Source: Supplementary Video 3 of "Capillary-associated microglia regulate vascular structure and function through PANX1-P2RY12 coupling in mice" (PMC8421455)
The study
The authors image microglia, the brain's resident immune cells, together with blood vessels in mice. They ask how microglial cell bodies are positioned relative to capillaries, compare cells at different positions and ages, and test what purine signalling and microglial removal do to these arrangements and to the vessels. Most of the imaging is two-photon microscopy in living adults.

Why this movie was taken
It is part of the description across ages, and shows living tissue from a neonate. It is a single-panel time-lapse of a brain slice from a postnatal day 5 (P5) CX3CR1-GFP/+ mouse; no drug or injury is mentioned. Green is GFP expressed under the fractalkine receptor promoter, marking microglia; magenta marks the vasculature (the dye used for this slice is not stated). There are 121 frames. The printed clock runs from 00.00 to 04:00, read here as hours:minutes, so about 2 min per frame; the unit is not stated. No scale bar is given.

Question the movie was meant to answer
In neonatal brain tissue, where are microglial cell bodies relative to the vessels, and what do the cells do over time?

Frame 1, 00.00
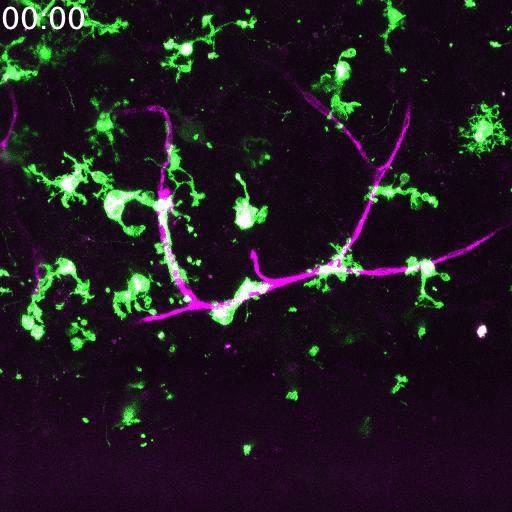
Microglia in this P5 brain slice occupy two settings, the capillary wall and the surrounding parenchyma, and the movie asks whether cells stay in one or move between them. CX3CR1-driven GFP fills their cell bodies and processes, although it also labels perivascular macrophages, so a cell lying along a vessel is not certain to be a microglial cell. From other work, microglia enter the brain in the embryo and are still multiplying and spreading in the first postnatal week, while capillaries are growing and branching. They survey tissue with motile processes, steered partly by purines acting on P2Y12, and engulf dying cells and debris. Slicing stops blood flow and injures tissue, so some activation is likely.

At the start, several cell bodies sit on the branching capillary: one at a fork with short processes spread around it, another stretched along the wall, and a long sheath of GFP following one branch. Others lie clear of any labelled vessel. Most look immature, with large bodies and few thick processes ending in bulbs or cup-like loops, possibly phagocytic; one parenchymal cell has a dense halo of fine processes. Overlap suggests contact but cannot prove it if depths are projected together, and one frame cannot show which cells are migrating.

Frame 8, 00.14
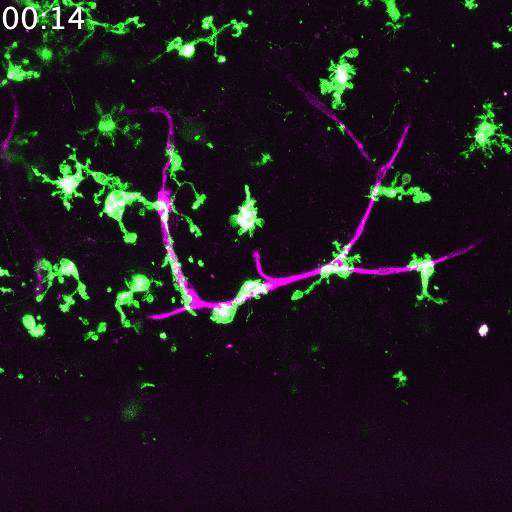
The microglia are remodelling their processes within minutes while most cell bodies hold position, so surveillance is running faster than relocation. The large cell beside the left capillary keeps its thick arm on the vessel as its hooked lower process becomes a straight, bulb-ended one. The cell at the fork sends out a bulb-tipped process, and the isolated cell in the middle slowly shortens its single stalk while short projections come and go around its body. This pace fits actin-driven extension and retraction, though nothing here reports actin or purine signalling.

The clearest movement along a vessel is at the lower end of the GFP sheath, which surges past the junction within about four minutes, spreading a broad protrusion beside it, and has drawn back almost to the junction by 00:14. Such a reversible surge looks like a process probing the wall, not a cell gliding along it. Near the upper right branch, a parenchymal cell pulls in the processes that had reached toward the vessel. Vessel tips shorten and deep cells fade together, probably focal drift, not regression or death.

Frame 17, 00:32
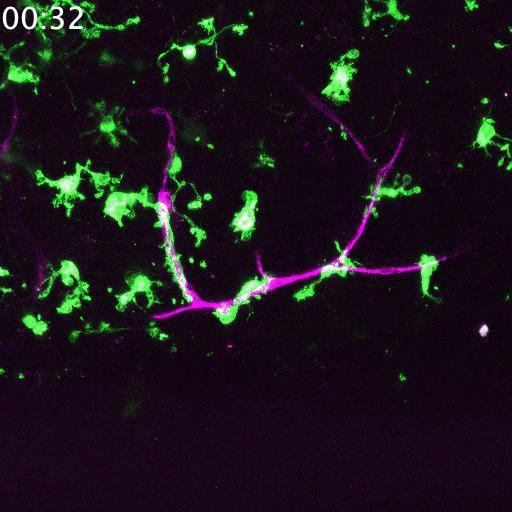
The microglia keep trading one set of processes for another while the capillary bed stays put, so each cell is resampling its surroundings from a nearly fixed station. The large cell beside the left capillary gradually pulls its lower process back into a broad body but keeps its arm on the vessel, suggesting steadier adhesion there than in free processes. The isolated middle cell takes in the last of its stalk and cycles through side arms before forming a thick, rounded lobe, possibly a phagocytic cup, though no target is labelled. The far-right parenchymal cell withdraws most of its radial processes, keeping a few on one side. Such polarisation can precede migration, but its body has hardly moved.

On the left capillary, the GFP sheath becomes denser along its upper stretch, and its lower tip stays just short of the junction with small advances and retreats. The sheath therefore behaves like a process spreading reversibly along the wall. Vessel-associated cells remain in place, with no clear arrival or departure.

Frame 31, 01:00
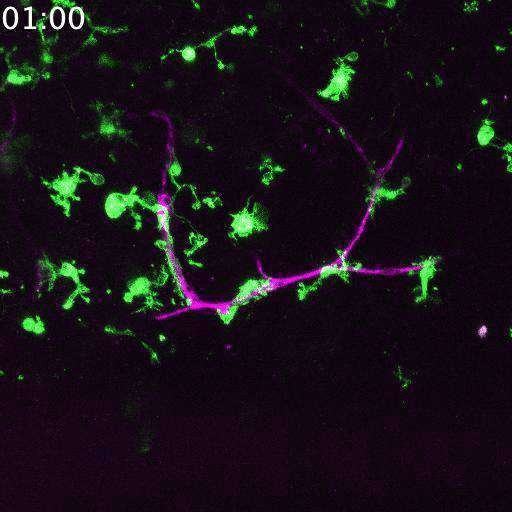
The microglia are loosening and redistributing their coverage of the capillary without leaving it, so vessel contact looks stable at the level of the cell body but changeable along the wall. The sheath on the left capillary stays dense for about the first ten minutes, then its lower stretch thins by roughly half while the stretch nearest the large cell's arm hardly changes, so this is local loss and not only the fading of the whole field; fine strands still run to the junction. Since the sheath meets that arm, it may be this cell's own extension, though overlapping cells could look the same. Meanwhile the large cell rounds up, and its arm thins and sprouts side branches but holds the vessel.

The microglial cell on the lower branch begins to shift its bulk along the wall: the rounded bulge at its junction end shrinks while the end nearer the fork stays full. The isolated middle cell swings broad lobes to different sides within minutes, then shows fine spikes and a thin veil. This weakens my phagocytic-cup reading and fits lamellipodial probing better. The far-right cell has become rounder with few processes, still without clear migration, and the other vessel-associated bodies keep their stations.

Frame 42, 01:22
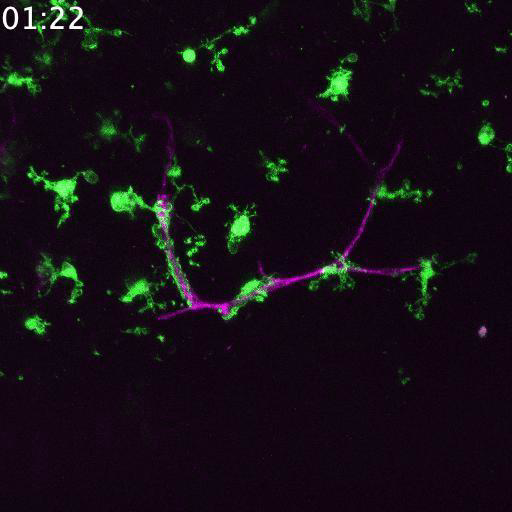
The vessel-associated microglia are anchored at the wall but still sampling the tissue around it, so a perivascular position does not confine their surveillance. The cell on the upper right branch lengthens its side process away from the capillary, and the one at the right branch's end sends out a thin new process and a longer, branched lower one. The fork cell retracts its long side process and grows a short tuft instead. These three bodies stay put, whereas the lower-branch cell reduces its junction end to a thin foot and keeps its bulk nearer the fork, so it has shifted along the wall without leaving it.

On the left capillary, the sheath persists as fine strands along the wall down to the junction, with small loops bulging outward. The large cell loses its lower process, and from about 01:16 its body edges a little way toward the vessel with its arm still attached; the shift is small, but nearby vessel and cells do not share it, so it may be the start of relocation.

The isolated middle cell moves its thin-walled lobe from one side to the other, then below, and elongates that way. Such switching suggests probing without a settled direction, probably by local actin protrusion.

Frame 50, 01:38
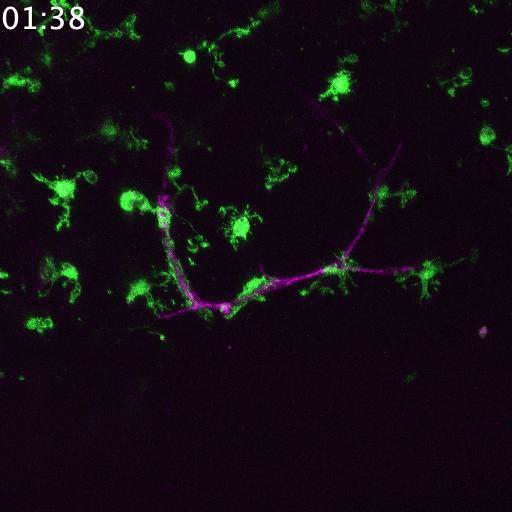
The large cell beside the left capillary is now moving its body toward the vessel, the clearest relocation so far. Its soma advances steadily over these 16 minutes, by about a third of its own width, while the capillary and neighbouring cells hold position, and its attached arm becomes shorter and thicker. This resembles somal translocation: a leading process anchors, then the body is drawn after it, probably by actomyosin contraction. A dark pocket opens on the body's vessel-facing side, perhaps a vacuole or a fold between body and arm; no cargo is labelled.

The sheath stays dense where the arm meets the wall and extends transient loops, then spikes, into the tissue. The parenchymal cell near the junction lengthens a process toward the lower branch, but its body stays behind.

Other vessel-associated bodies remain in place: the upper-right cell retracts its side process, while the right-end cell shortens its lower process and sprouts back along the vessel.

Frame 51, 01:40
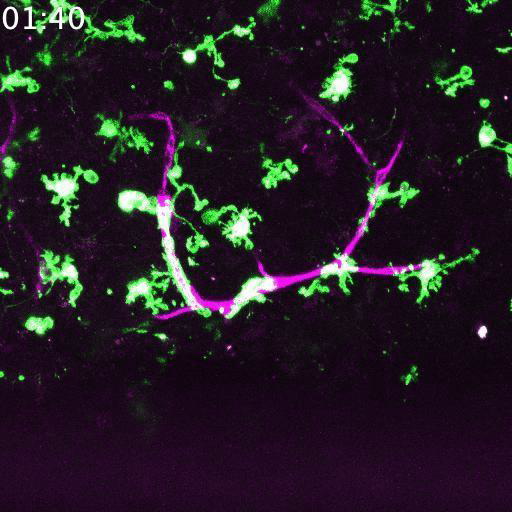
The microglia and capillaries probably changed little in these two minutes: both labels brighten across the whole slice at once, which points to an imaging adjustment, not increased CX3CR1 promoter activity or restored flow. The stronger signal shows how much of the system had been hidden, and how much is still missing. The upper ends of the left capillary and of one upper right branch are visible again, which argues against their regression, but the outer stretch of the right branch and the tip of the other upper branch do not return, nor do most of the deep cells beyond the lower vessels. Those parts have probably left the imaged depth, although local loss of dye cannot be excluded.

The sheath now appears nearly continuous along the left capillary down to the junction, but saturation evens it out, so this does not show that the membrane has thickened again.

Vessel-associated bodies keep their stations, and the large cell stays joined to the wall by its short, thick arm. Its dark pocket is masked by saturation, so it cannot be called closed. The isolated middle cell pushes out a large-bulbed process toward the left capillary; a small loop stood there before, and the bulb lies beyond it, so this is probably new growth.

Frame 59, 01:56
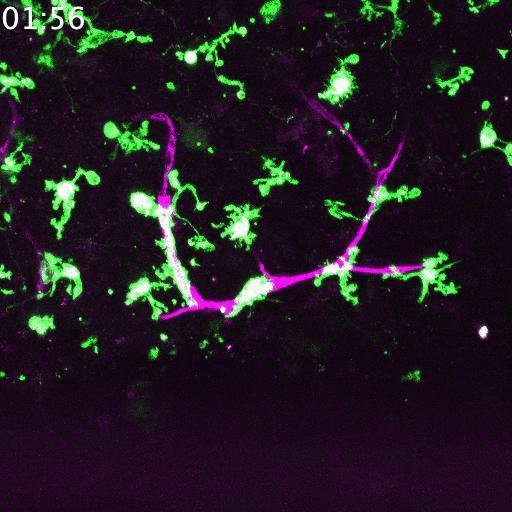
The large cell beside the left capillary resumes moving toward the vessel after a pause: its soma holds until about 01:50, then shifts inward by more than a third of its width within six minutes, becoming compact as its arm shortens almost to nothing. Advance, hold and step together fit somal translocation in bursts, probably actomyosin contraction against an adhered leading process. The sheath stays dense along the wall, with only its lower edge fluctuating near the junction, so it may be the anchor if it belongs to this cell.

A rounded GFP body that has lain along the capillary just above starts to leave its stretch of wall, losing its upward tail and sliding down. Its thin, branched process meets the wall where the large cell's arm does, so it is either a swollen branch of that cell or a small second cell.

On the upper right branch, a vessel-associated cell extends a thin-stalked process with a branched tip into the parenchyma within about ten minutes; overlap hides whether the upper or fork cell owns it. The fork cell loses its left-hand process and lengthens its lower tuft, and the right-end cell withdraws its longest one, while both bodies stay put. The isolated middle cell loses its large bulb within two minutes and soon has only short projections, so that reach formed no lasting contact.

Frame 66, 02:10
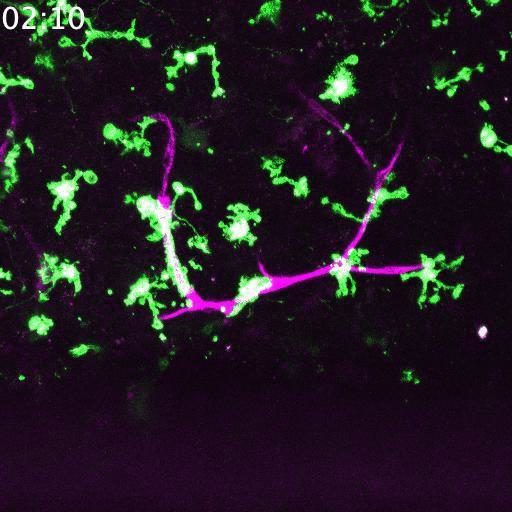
The large cell has brought its soma up against the left capillary, so a parenchymal body with one foot on the vessel is becoming a perivascular one. Its body edges inward and merges with the sheath, and from about 02:04 it pushes a ruffled lobe into the tissue alongside the wall and a small knobbed process from the side facing away from the vessel. Renewed protrusion after the compact phase suggests contraction has given way to actin-driven exploration; the rear process could equally be a retraction remnant. The sheath stays in place, its lower end drawing back slightly from the junction, consistent with an anchor but still not proof of ownership.

The rounded body above keeps sliding toward the large cell, leaving the upper capillary bare, and now hangs on a short stalk from the point where that cell meets the wall, with a hooked, bulb-tipped process beyond it.

The parenchymal cell near the junction extends its lower process to the lower branch by 02:04 and still overlaps it at 02:10, while its soma stays behind. The fork cell pulls in its arm along the vessel and gathers around the branch point, whereas the right-end cell spreads several bulb-tipped processes outward. Both somata remain stationed, as does the isolated middle cell, whose lobes now favour its upper side.

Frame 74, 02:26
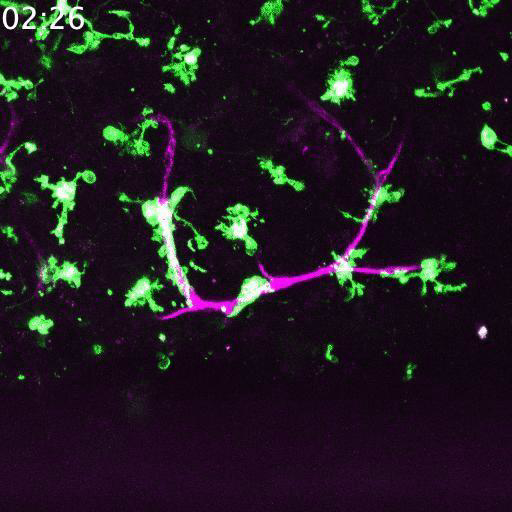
The large cell pauses at the wall of the left capillary and surveys from its new position. Its soma makes only a small further shift inward, while the process on its tissue-facing side thickens into a bulb by 02:18, thins, then lengthens again. That cycling favours active protrusion over my alternative of a retraction remnant. Across the vessel, the rounded body drawn down from the upper capillary takes up its hooked process and broadens by about 02:20 into a curved lobe rooted beside the large soma. Soma and branches gathering on one anchoring point fit a single cell pulling its leading arbor in, although a small second cell moving to the same spot would look alike. The sheath persists.

Contact alone does not commit a cell to the vessel. The parenchymal cell near the junction withdraws its process from the lower branch, and the cell beside the left capillary's upper bend keeps a contact without moving its body. Relocation probably also needs firm adhesion and contraction.

The long process on the upper right branch retracts, and the right-end cell trades several outward processes for one along the vessel. Both the right-end and fork somata stay put, as does the isolated middle cell, which adds a lower bulb.

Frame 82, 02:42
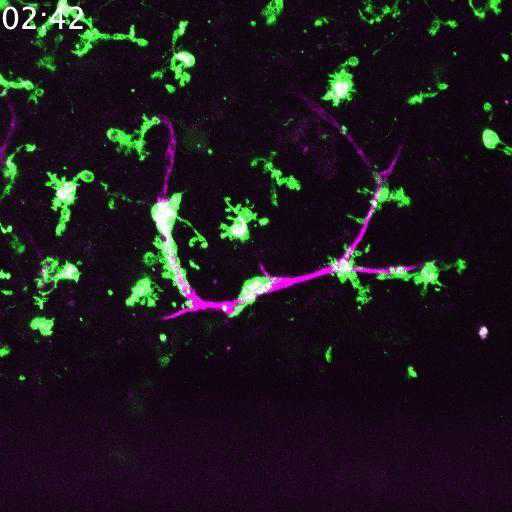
The large cell completes its move onto the vessel: its soma ends the interval astride the left capillary. The bulge on its tissue side narrows and stretches down along the wall, then is gathered into a compact oval body between 02:40 and 02:42, another quick step that fits actomyosin contraction. Meanwhile its tissue-facing process keeps extending outward, then thins to a beaded thread with a forked tip, so the cell still probes the parenchyma it left. The curved lobe across the vessel shortens and is drawn in against the soma, leaving a pointed stub.

Below the soma, the sheath narrows to a neck and looks patchier over the dye, with small loops bulging into the tissue. That could be membrane drawn into the soma, or a boundary between two cells.

The cell at the upper bend keeps its contact without relocating. The fork and right-end cells also hold station; the fork cell lengthens its lower process while the right-end cell loses its own. The isolated middle cell replaces its lower bulb with upper fingers.

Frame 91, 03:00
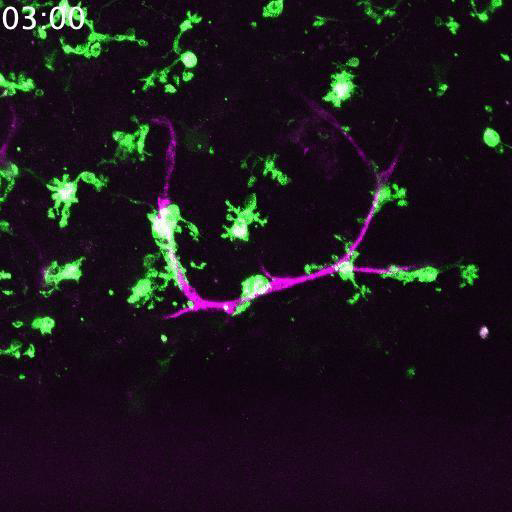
The large cell on the left capillary has switched from approaching the vessel to creeping along it. Its soma shifts a short way toward the junction, mostly by 02:52, uncovering a stretch of labelled vessel above it. It then broadens into lobes, suggesting contraction followed by renewed spreading. The thread into the parenchyma it left loses its forked tip but persists, perhaps as a trailing process. Below it, the sheath thins over the dye and throws loops into the tissue.

The microglial cell at the upper bend, whose contact looked lasting, pulls its process off the vessel by 03:00 and extends another away from it. That supports transient contact without adhesion strong enough to draw the body in.

The right-end cell trades its spiky outline for a smooth body stretched along the capillary, with a branched tuft beyond it on a thin stalk. This polarised shape could precede gliding, but its soma has barely moved. The cell on the lower branch rounds up in place, and the isolated middle cell raises a thick upper lobe.

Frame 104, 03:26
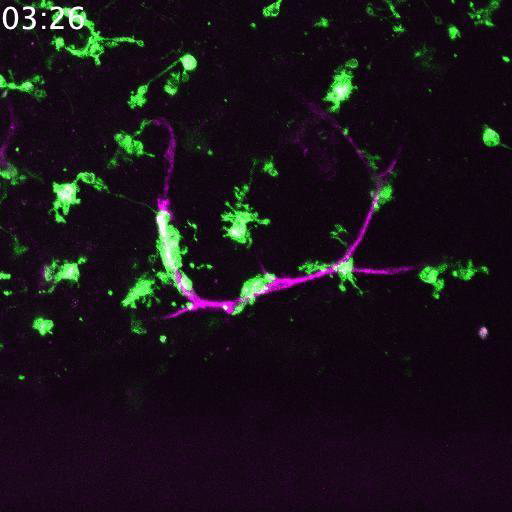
The large cell on the left capillary is now gliding along the wall, shifting most of its body toward the junction while staying in contact with the vessel. Its soma barely moves until about 03:08, stretches along the wall by 03:18, then bulges lower, leaving a narrow tail with a rounded cap at its former site and a rounded lobe near the junction by 03:26. This fits leading-edge adhesion with contraction of the rear, although the cap could be a small second cell, since the lobe from the upper capillary merged here. The soma moves into the stretch the sheath occupied, supporting but not proving that the sheath was its leading process. The thread into the parenchyma stays attached at the old site, as a trailing process would, and its far end now points to a neighbour's looped process, which has grown toward it.

The right-end cell withdraws its extension from the capillary between about 03:12 and 03:18, leaving labelled vessel bare while its soma stays. Its elongation did not lead to gliding. The upper-bend cell re-establishes contact by 03:08 and keeps it without relocating. Above the isolated middle cell, a separate GFP-filled cluster lowers an arched, bulb-tipped process that meets the middle cell's upper fingers at about 03:10 and stays beside them, so two surveying territories touch away from any vessel.

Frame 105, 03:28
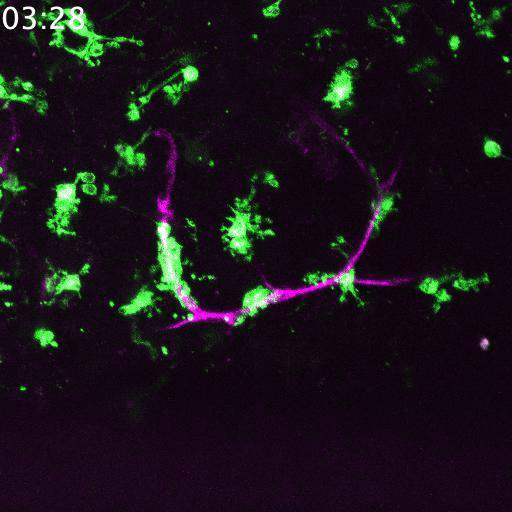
The microglia have probably kept their positions over these two minutes. The capillaries and every vessel-associated cell jump together by the same small distance, so each soma stays in register with its stretch of wall, meaning the slice or stage moved and the cells did not migrate. The large cell remains astride the left capillary with its lower end close to the junction, so the glide neither advances nor reverses.

Some parenchymal cells, such as the one above the upper right branch, do not jump, and the isolated middle cell now shows two bright centres. The shift probably came partway through the depth stack and doubled cells that span it, so this is not evidence of division. That the large cell moves with its vessel suggests they share a similar depth, which modestly supports real contact.

The thread from the large cell to its neighbour's looped process is now fainter and broken, but retraction cannot be separated from the jump.

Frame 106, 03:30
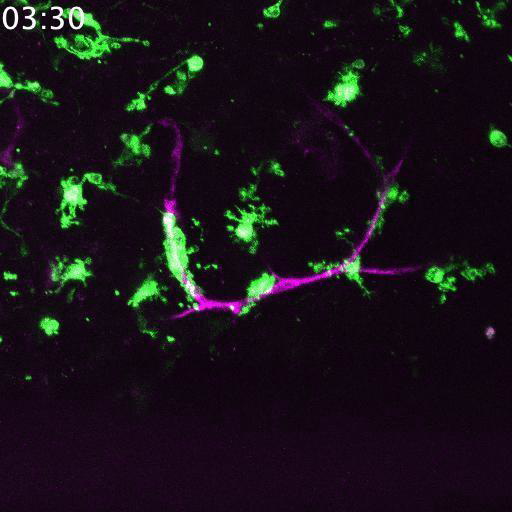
The microglia hold their stations along the capillaries, and the middle cell's apparent second centre is gone: it again shows one compact soma with short processes around it. That supports my reading that a jump during the depth stack doubled it, rather than division, since two daughters would not fuse within two minutes. The vessels shift again, mostly back toward their earlier place, but each vessel-associated soma stays in register with its stretch of wall.

The large cell neither advances nor retreats along the left capillary. On the flank away from the thread, a small bud present before the jump now stands out as a knob, while the spur on its opposite side is gone, consistent with fast local protrusion and retraction during a pause in gliding, although the jump may have distorted the earlier outline.

The neighbour's looped process now tapers into a faint thread aimed at a short spike on the large cell's upper end. The thread's earlier break was therefore probably at least partly motion. As the large cell had put out its own process along this line, two processes probably lie nearly tip to tip here. A gap remains, so contact between the two cells is not shown.

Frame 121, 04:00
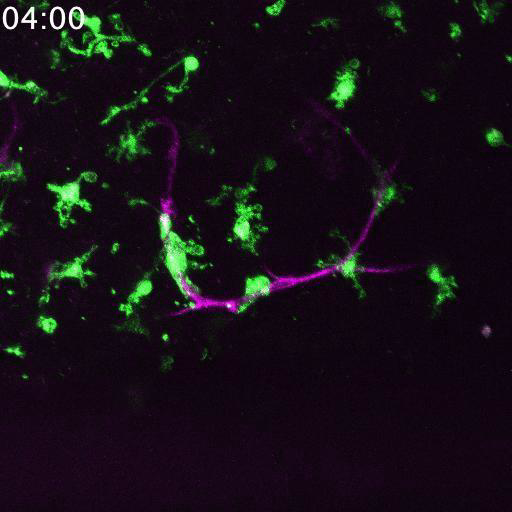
The large microglial cell ends the movie still riding the left capillary. Its bulk edges slightly further toward the junction, with a narrow neck below the bright, rounded cap at its former site, while GFP below it alternately thins and refills over the dye, so its leading edge is not advancing steadily. Its flank knob grows by 03:50 into broad, looped lobes, probably actin-driven probing.

The thread to its neighbour becomes a nearly continuous beaded strand by 03:50, then breaks, leaving a bulb-tipped stub on the large cell and a separate knob near the neighbour's loop. A break between two stubs fits two processes that met and parted, although chance overlap remains possible. The neighbour also extends and withdraws a hooked lower process.

The upper-bend cell drops its vessel contact soon after 03:30 and reaches the bend again by 04:00, with its body a little closer than at the start. The right-end cell retracts its outlying tuft and the lower-branch cell rounds up at the fork-side end of its stretch, with both somata nearly still. A process near the middle cell reaches toward the capillary while that body stays. Over four hours, one tracked cell clearly relocated to and along a vessel, the lower-branch cell shifted a shorter way along its wall, and most others remodelled in place, though slicing may influence both behaviours.

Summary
Microglia in this P5 slice combine fast process remodelling with slow, less common soma movement. CX3CR1-GFP cells start both on the capillaries and in the parenchyma, extending and retracting processes within minutes throughout. The main exception to stationed bodies is the large cell beside the left capillary. At 00:00 its soma lies in the tissue with one arm on the wall. It advances from about 01:20, pauses, steps inward at 01:50–01:56, reaches the capillary by 02:10, sits astride it by 02:42 and moves along it toward the junction, mainly at 03:08–03:26: roughly two and a half soma widths in all. By 04:00 its body occupies the stretch the GFP sheath once covered. This fits anchoring by a leading process followed by bursts of actomyosin-driven translocation, though neither adhesion nor force is reported. Two smaller shifts occur: the lower-branch cell moves its bulk along the wall away from the junction, mostly at 00:42–01:22, and the upper-bend soma ends modestly nearer its vessel, though drift contributes. The labelled capillary layout stays largely unchanged; the outer right branch fades early and does not return, which probably reflects depth or dye loss and does not show regression.

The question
The movie answers partly. Microglial bodies occur both on vessels and away from them (00:00), and the two positions can interconvert in at least one direction: the large cell goes from parenchyma to capillary (01:22, 02:10) and then along it (03:00, 04:00). The fork and lower-branch cells stay associated throughout while changing shape; the right-end cell lies beyond the visible dye at 04:00, where lost contact and vessel fading cannot be separated. I saw no clear departure into the parenchyma. One slice cannot give the frequency of association, projected depth may mimic contact, and slicing may provoke movement. Perivascular macrophages share the label; in adult cortex they lie on larger arterioles and venules, and the cells on capillaries are microglia [PMC12216979], which favours microglia here but was not tested at P5.

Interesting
1. The GFP sheath covers the wall before the large soma arrives there, and is largely replaced by that body by 04:00. A rounded body and thin branches on the same capillary meet the wall at the same point, and the rounded body leaves its stretch from about 01:54 and is drawn in against the arriving soma by 02:42. Together they may be a branched leading arbor that sets the route; moderate confidence, since a second cell could own part of it, including the cap left behind after 03:18. Sparse multicolour labelling with a nuclear marker would settle ownership; integrin or myosin II inhibition would test anchoring and traction.

2. Vessel contact alone does not predict recruitment. The junction cell touches the lower branch around 02:10 and withdraws, while the upper-bend cell makes, loses and regains contact with only modest soma displacement. Stable adhesion may be required; moderate confidence in the pattern, low in the cause. Three-dimensional tracking of contact duration against later soma movement, with and without P2Y12 blockade, would test this.

3. Processes from neighbouring cells meet away from vessels. The thread the large cell extends from 02:04 seems to link with a neighbour around 03:50, then breaks, and a cluster above the middle cell lowers a process onto that cell's fingers at about 03:10. These could be brief contacts guiding spacing or chance overlap in depth; low confidence. Two-colour mosaic labelling at higher axial resolution, then cutting the strand by laser, could distinguish these.

